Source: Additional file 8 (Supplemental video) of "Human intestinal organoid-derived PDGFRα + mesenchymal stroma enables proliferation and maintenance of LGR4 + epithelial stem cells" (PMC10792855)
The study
The authors grow intestinal organoids from human pluripotent stem cells, isolate epithelial cells (code name RYU) and mesenchymal stromal cells (code name LONG) from them, and test flat, adherent co-culture of the two, with the stromal cells as a feeder layer.

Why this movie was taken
It follows one such co-culture over days. Epithelial cells derived from human embryonic stem cells (the ESC line in the methods is SEES2) are on a layer of organoid-derived mesenchymal stromal cells, which the paper describes as spindle-shaped. In the general protocol, epithelial cells are seeded on confluent stromal cells in ESTEM-HE medium, changed every 2 days. Single greyscale panel, with no fluorescent marker mentioned; the imaging mode is not stated for the movie (comparable stills are phase contrast). The printed clock runs from 0d 0h 0m to 7d 0h 0m, about 2 h per frame if evenly spaced. Scale bar 400 µm; field 1.75 x 1.29 mm. Passage number and time since seeding are not stated.

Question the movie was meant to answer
How do the epithelial cells behave on the stromal layer over a week, and does the area they cover change?

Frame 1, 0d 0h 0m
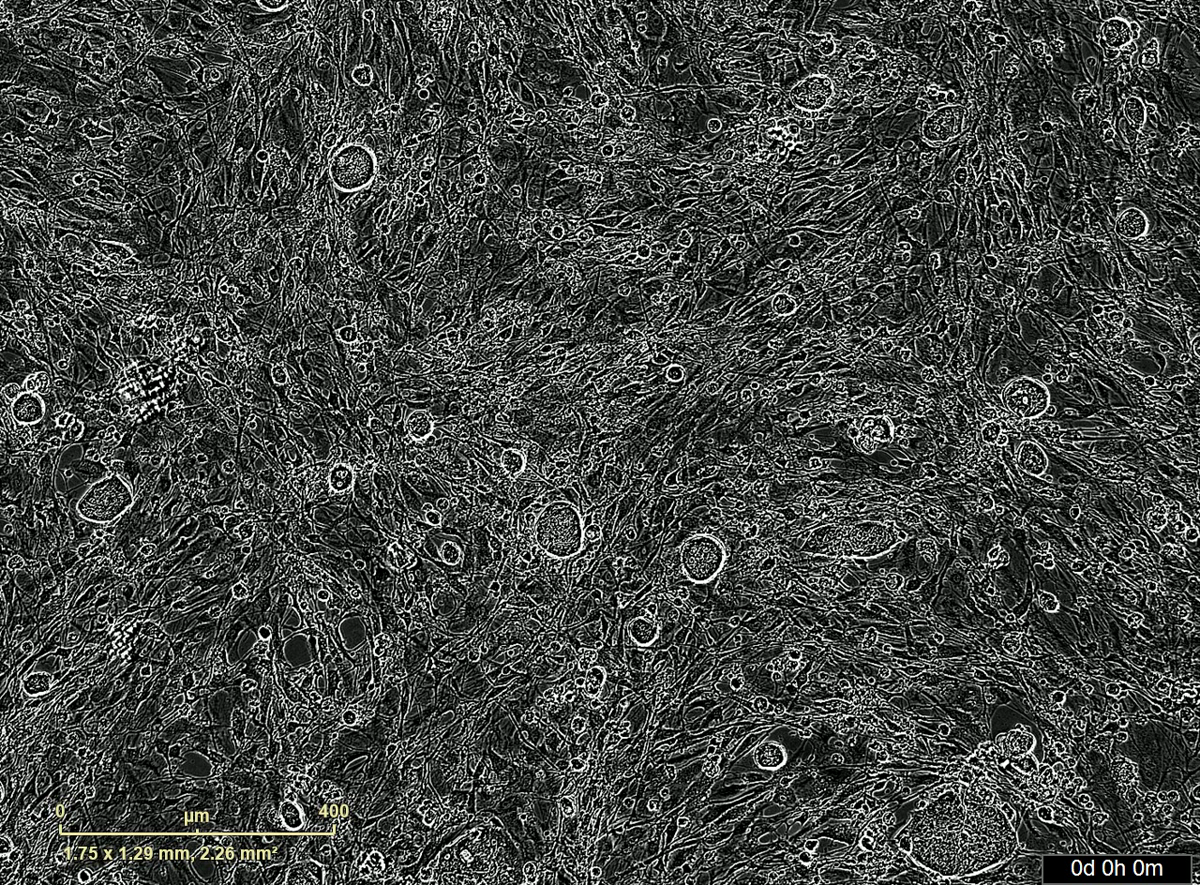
This co-culture rebuilds, in flat form, the partnership that maintains the gut lining. Intestinal epithelial cells bind one another through junctions into a cohesive sheet, while mesenchymal stromal cells beneath supply matrix to grip and, as known from intestine, niche signals such as Wnt ligands, R-spondins and BMP inhibitors that support epithelial proliferation. The experiment asks whether stem-cell-derived epithelium can attach, spread and gain area on organoid-derived stroma over a week.

At the start, the stroma dominates. Its spindle-shaped cells are near confluent and align with their neighbours in swirling bundles, as crowded fibroblast-like cells do, leaving only small bare gaps. The epithelium is probably the scattered compact islands, mostly 40–80 µm across, whose smooth, sharp rims enclose granular, tightly packed cells. Such rounded outlines suggest that cell–cell cohesion and edge tension still outweigh spreading on the stroma. A few larger or elongated patches, including one about 170 µm wide at the lower edge, look flatter and may already be spreading. The many single round bodies could be unattached epithelial cells, dividing cells or dying ones; without a marker, one frame cannot separate these. Epithelial cover is therefore small and fragmented, and growth could come from islands expanding, merging, or both.

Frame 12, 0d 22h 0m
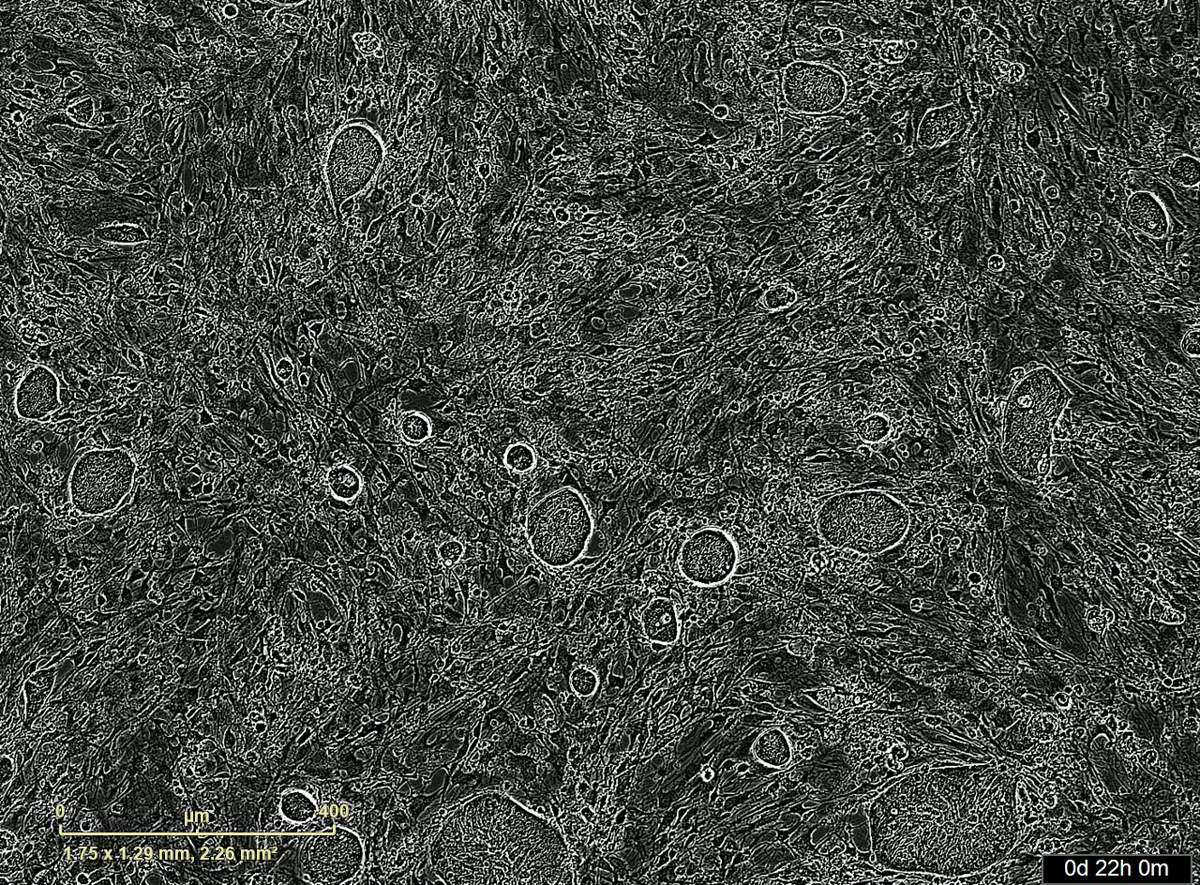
The epithelial islands are gaining ground, mostly by each one enlarging in place. Islands that can be followed throughout grow steadily rather than in a jump: one near the centre goes from roughly 70 × 80 to 95 × 115 µm, about double its area, and its rounder neighbour widens from about 63 to 84 µm. Division, flattening of existing cells, or both could produce this; the images do not resolve individual divisions.

Cohesion and spreading are balanced differently from island to island. Many keep smooth, taut rims, while one drew out a tail late in the interval, probably following the aligned stroma. Two adjacent islands at the right were replaced by one irregular, flatter patch by about 12 h, probably a fusion. The smallest islands changed little.

The stroma stays motile, closing several bare gaps within hours, so expanding islands must displace or override stromal cells. Loose round bodies become fewer, but whether they attached, died or washed away is unclear.

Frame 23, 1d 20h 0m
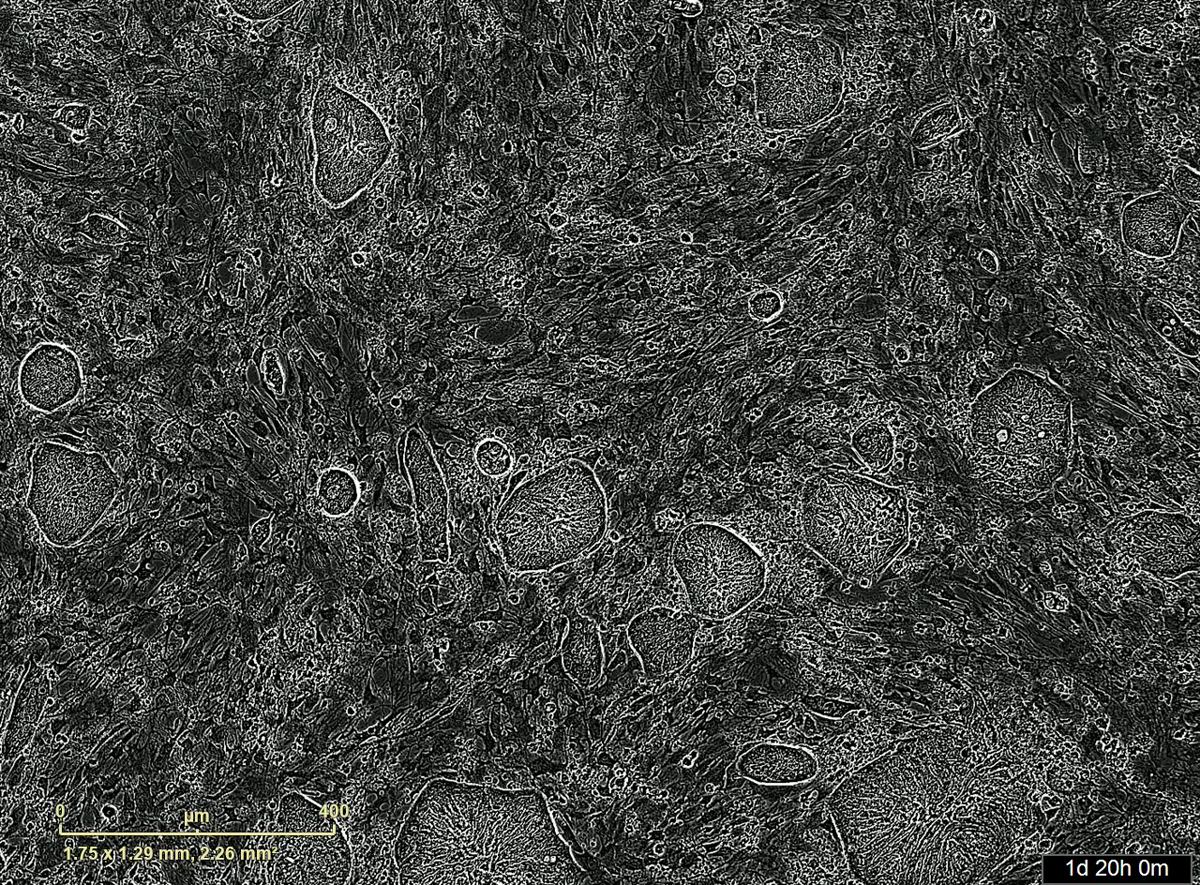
The epithelial islands keep enlarging, and more of them shift from taut, rounded colonies to spreading sheets. The followed island near the centre roughly doubles in area again, to about 160 µm across. Its rounder neighbour keeps a smooth rim until about 1d 16h, then within 4 h loses part of it and widens to about 135 µm. So quick a change suggests flattening as adhesion to the stroma overcomes edge tension, probably on top of slower growth by division.

The stroma seems to shape this advance. Several islands become angular, and one small island stretches into a slit nearly 200 µm long along the neighbouring spindle cells, possibly joining a smaller island below. Stromal bundles may guide or confine epithelial edges, though active epithelial crawling could also do this.

The probable fusion at the right is now one compact, rounded island, supporting that reading. The largest patches also advance, while a few small islands remain round and grow little.

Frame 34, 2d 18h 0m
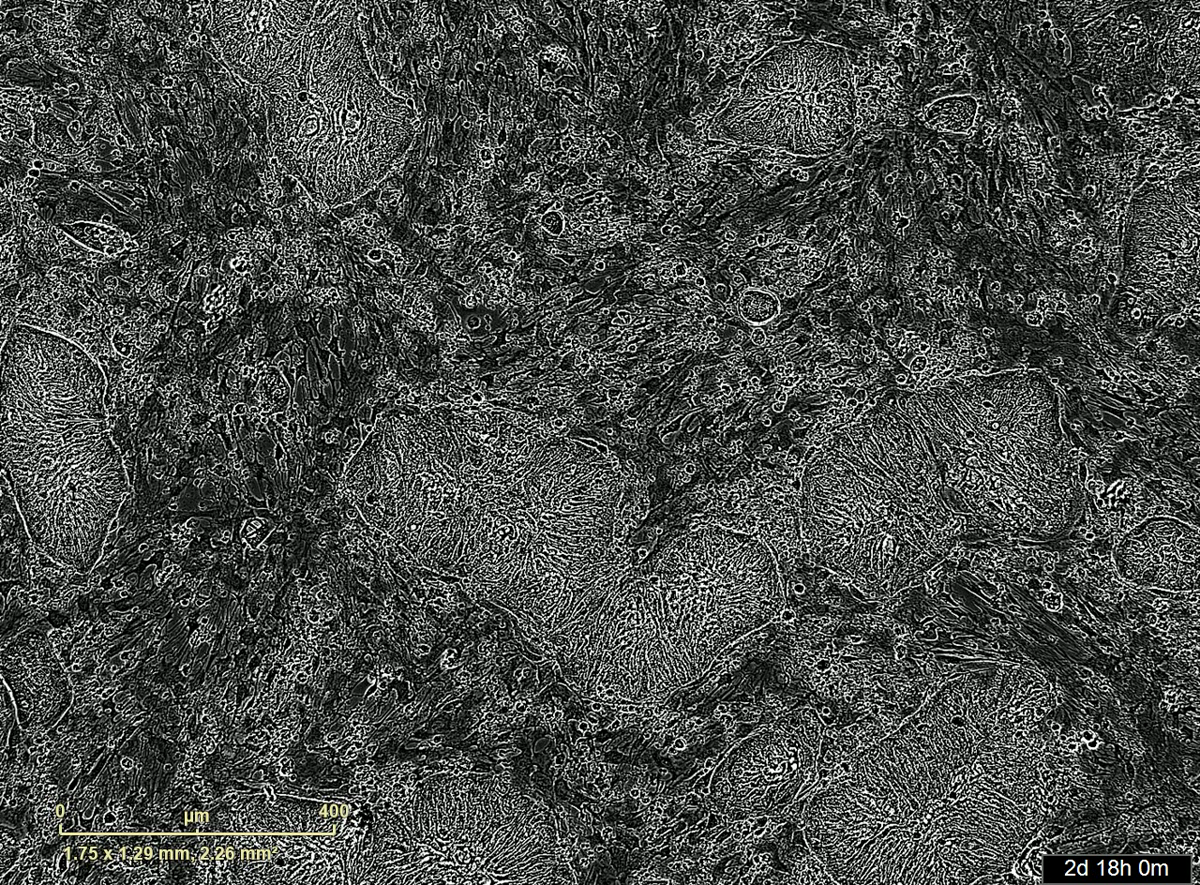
The epithelium now gains ground by fusion as well as by enlargement of single islands, turning separate colonies into continuous sheets. Near the centre, the followed island takes in the small round island beside it by about 2d 4h, then the widening slit-shaped island and another round one. Its former neighbour has already joined an island below. A further small island between them closes the last gap, touching both sides by about 2d 8h. By 2d 14h they form one V-shaped sheet, about 650 µm long at 2d 18h. Pairs on both sides merge similarly.

Rims disappear within hours of contact, so the islands probably seal through cadherin-based junctions, as other epithelia do. The central sheet covers about 2.4 times the summed area its starting islands had at 1d 20h, so spreading, probably with division, adds to fusion. The radial texture inside suggests outward-stretched cells, though underlying stroma could contribute.

Epithelium now covers roughly a quarter of the field. Stroma persists between sheets and in the V's notch; whether advancing epithelium displaces or overgrows it is unresolved. One isolated island, about 50 µm wide, barely grows.

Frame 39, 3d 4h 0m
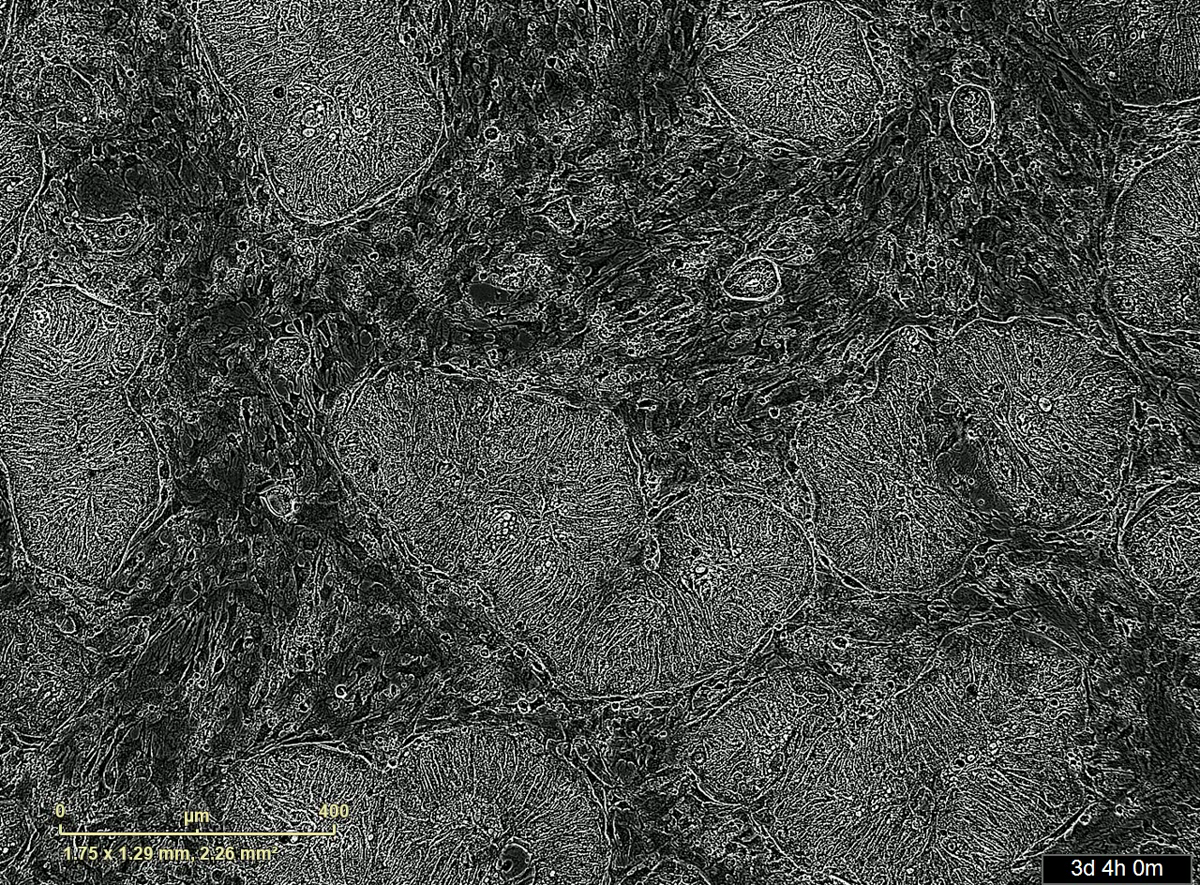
The epithelial sheets keep expanding, and the stroma between them is being squeezed into narrower corridors. Nearly every large sheet advances: the left-hand one widens by about 50 µm, and the central V grows from about 650 to 710 µm across as its two lobes close the notch to a thin cleft. Stromal strands now run along many sheet edges, which favours epithelium pushing spindle cells aside and aligning them, although overgrowth of some cells remains possible.

Contact does not guarantee complete sealing. In the right-hand pair, the seam widens progressively from about 2d 22h into a dark, smooth cleft that opens toward the stroma below, so my earlier reading of that merger as complete was too strong. Trapped stromal cells or opposing tension between the lobes could keep it open. The central and right-hand sheets now nearly touch but retain separate rims.

Radial texture still centres on individual lobes, suggesting little mixing between them. The isolated small islands remain far smaller than the sheets, perhaps with fewer proliferative cells.

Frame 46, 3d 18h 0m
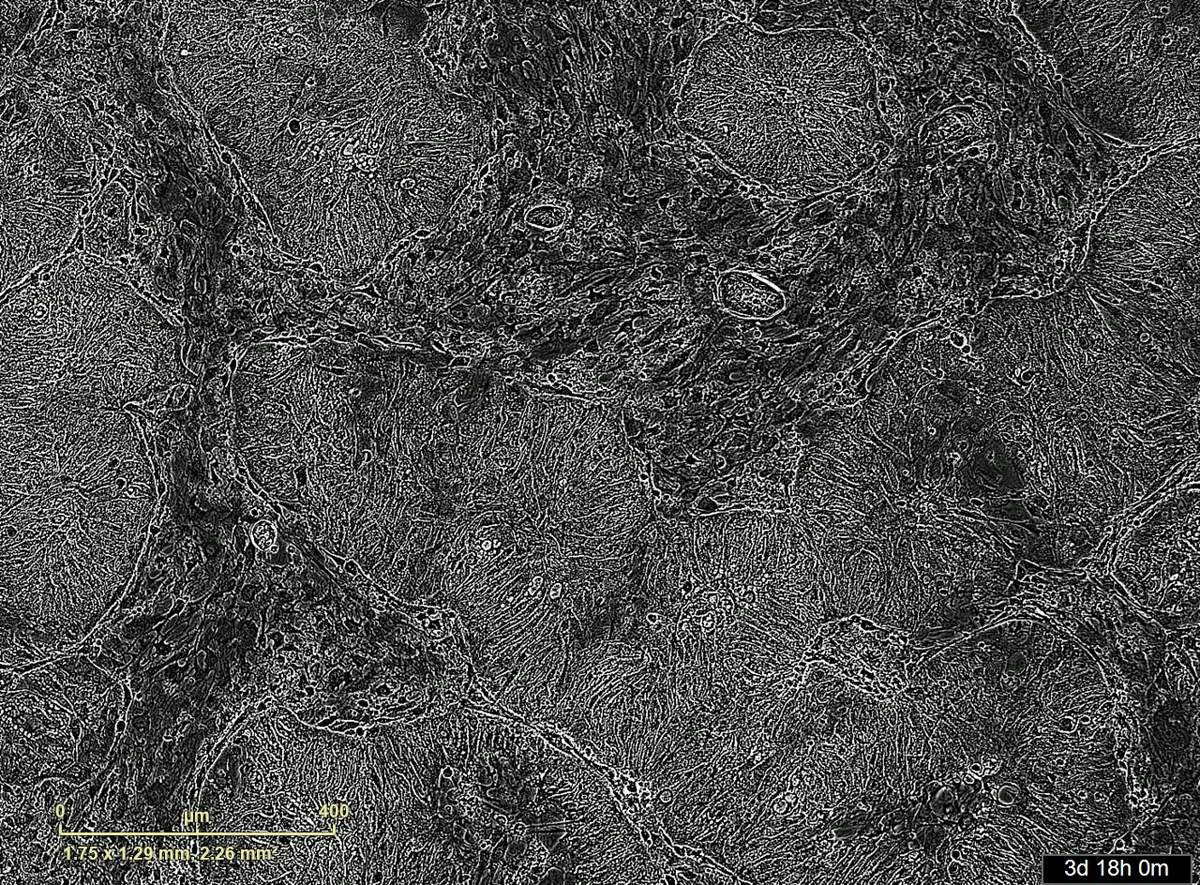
Fusion now links the epithelium across much of the field. The central and right-hand sheets touch by about 3d 8h and lose their dividing rim by 3d 12h, when the right-edge sheet also looks continuous with them. By 3d 16h–18h the lower-right sheet has joined too, leaving a tongue of stroma partly enclosed at the junction.

Free edges advance as well: the central sheet's left lobe moves about 140 µm in 14 h, squeezing the stromal corridor there from roughly 250 to under 100 µm. Against the lower-left sheet, stroma persists as a thin strand and the two sheets have not fused, so intervening stromal cells or matrix probably keep epithelial junctions from forming.

The right-hand cleft is now a dark patch largely surrounded by epithelium. Similar dark, textured patches appear inside other sheets, possibly through crowding, thickening or local detachment. Two rounded bodies in the central sheet, present from 3d 12h, have shrunk or broken up by 3d 18h; they could be fluid-filled blisters or extruded clumps.

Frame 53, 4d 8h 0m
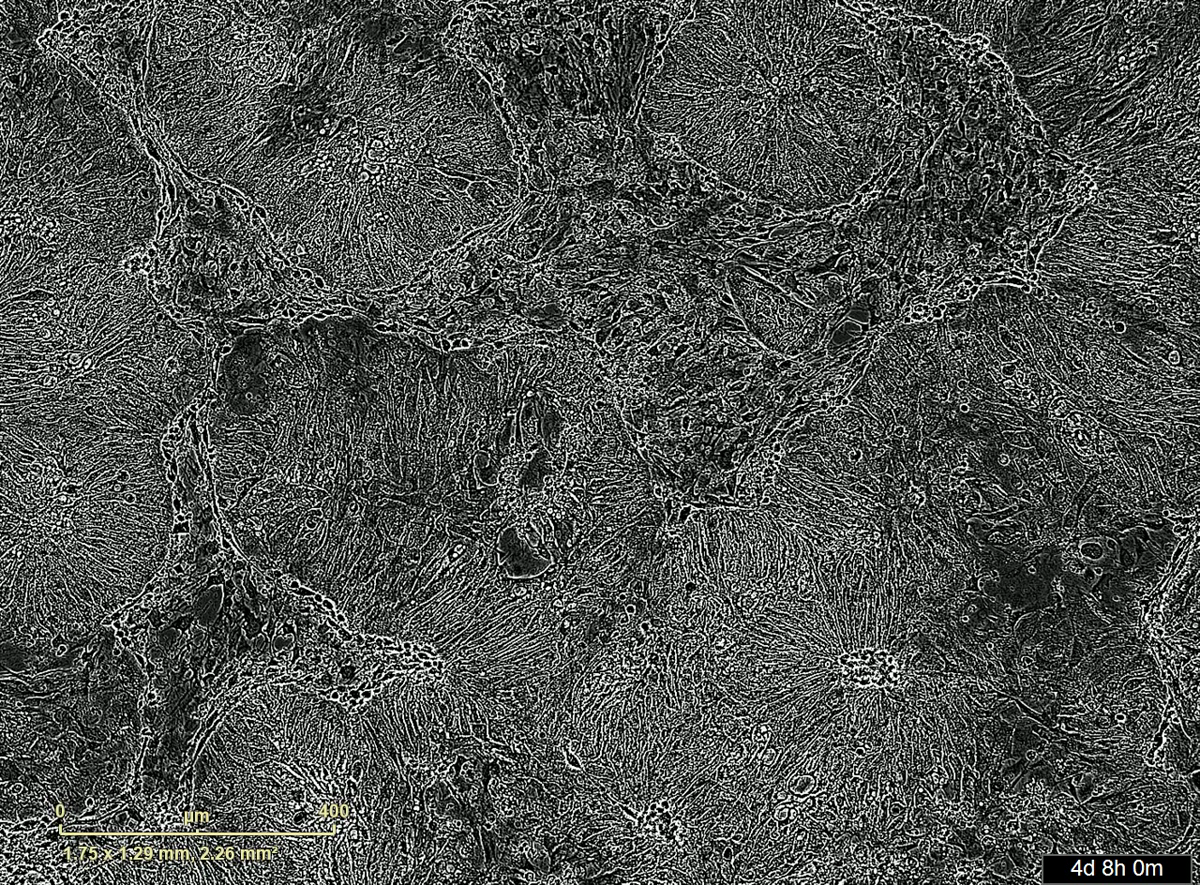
The epithelium is now joining across stroma that recently kept the sheets apart. The strand between the central and lower-left sheets is interrupted by about 3d 22h and reduced to traces by 4d 8h, as radial epithelium becomes continuous there; that barrier was temporary. On the right, the cord tying the partly enclosed stromal tongue to a knot near the field edge pulls straight by 4d 4h and parts between 4d 6h and 4d 8h. The knot then lies roughly 70 µm farther out, and the tongue is left as a compact cluster about 80 µm wide. Straightening, breakage and recoil indicate a cord under tension, probably from actomyosin in stromal cells, though pulling by the spreading sheets could add to it. A dark zone widens where the cord's knot had been anchored, perhaps a stretched or thinned layer.

Free edges still advance: the rounded upper island widens from about 300 to 400 µm, and the left corridor narrows from roughly 110 to 60 µm. Two compact, rimmed bodies within the stroma become angular and lose their rims, consistent with late spreading of small islands.

Sharply bounded dark areas come and go inside the sheets. One in the lower-right sheet is present at 3d 22h–4d 0h and gone by 4d 4h; one in the central sheet at 4d 4h shrinks by 4d 6h, and others stand nearby at 4d 8h. Short-lived gaps under tension, or fluid beneath the sheet, could produce them.

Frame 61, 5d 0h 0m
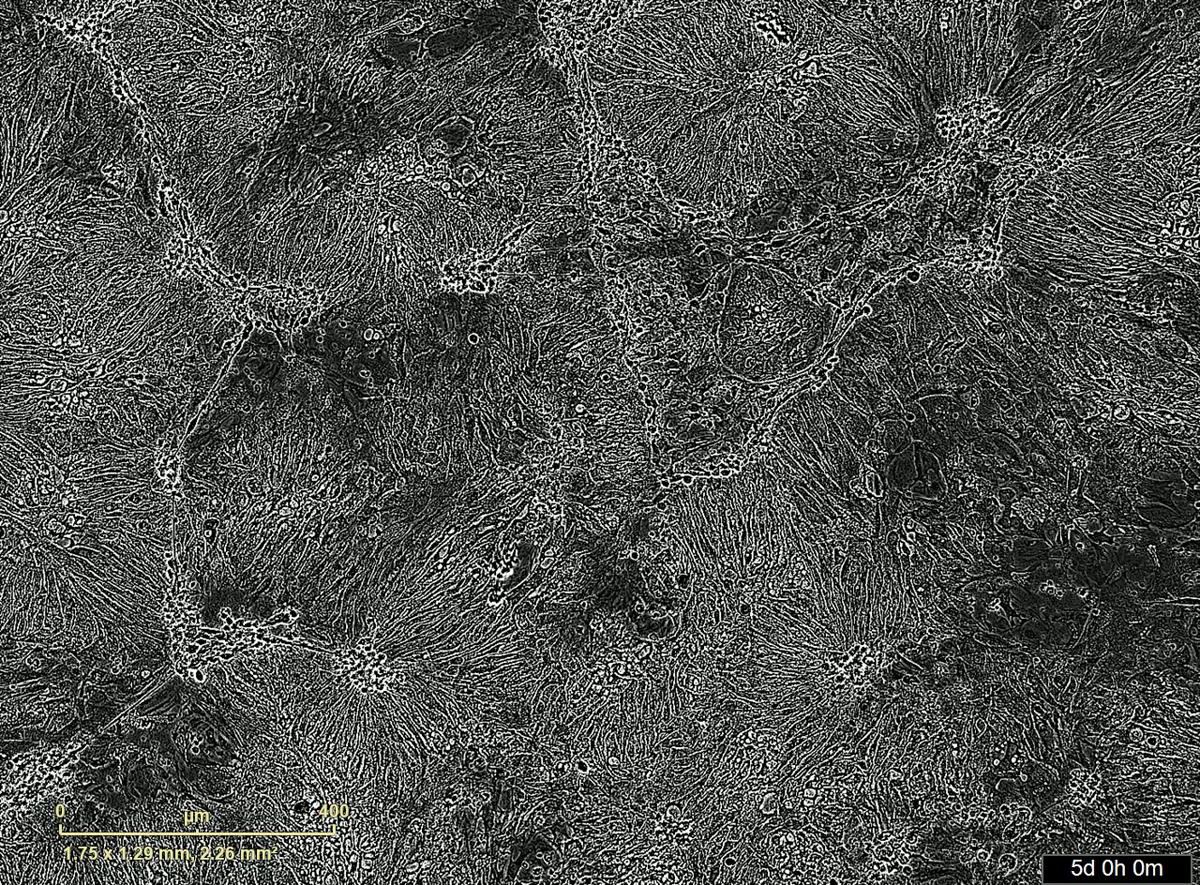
The stroma between the sheets is collapsing into narrow cords and knots, and the epithelium is close to a continuous layer. The corridor between the two upper sheets shrinks from about 210 to 50 µm, while the cord above the central sheet breaks by 4d 22h, leaving compact clusters with radial epithelium continuous between them. The same happens between the upper island and its right-hand neighbour. Residual stromal cells probably contract and cohere as epithelium advances; radial texture around several clusters suggests they are points of tension. Overgrowth of stroma remains possible, since the feeder layer beneath cannot be seen.

Within the shrinking central stroma, a small island becomes distinct and spreads to roughly 170 µm across, so late islands can still expand if not yet engulfed.

The largest sharply rimmed dark area in the central sheet, about 80 µm wide at 4d 10h, contracts by 4d 12h and is gone by 4d 14h: it closed, or fluid drained. Smaller ones appear nearby at 4d 14h. The diffuse dark zones persist, perhaps where cells are differently layered.

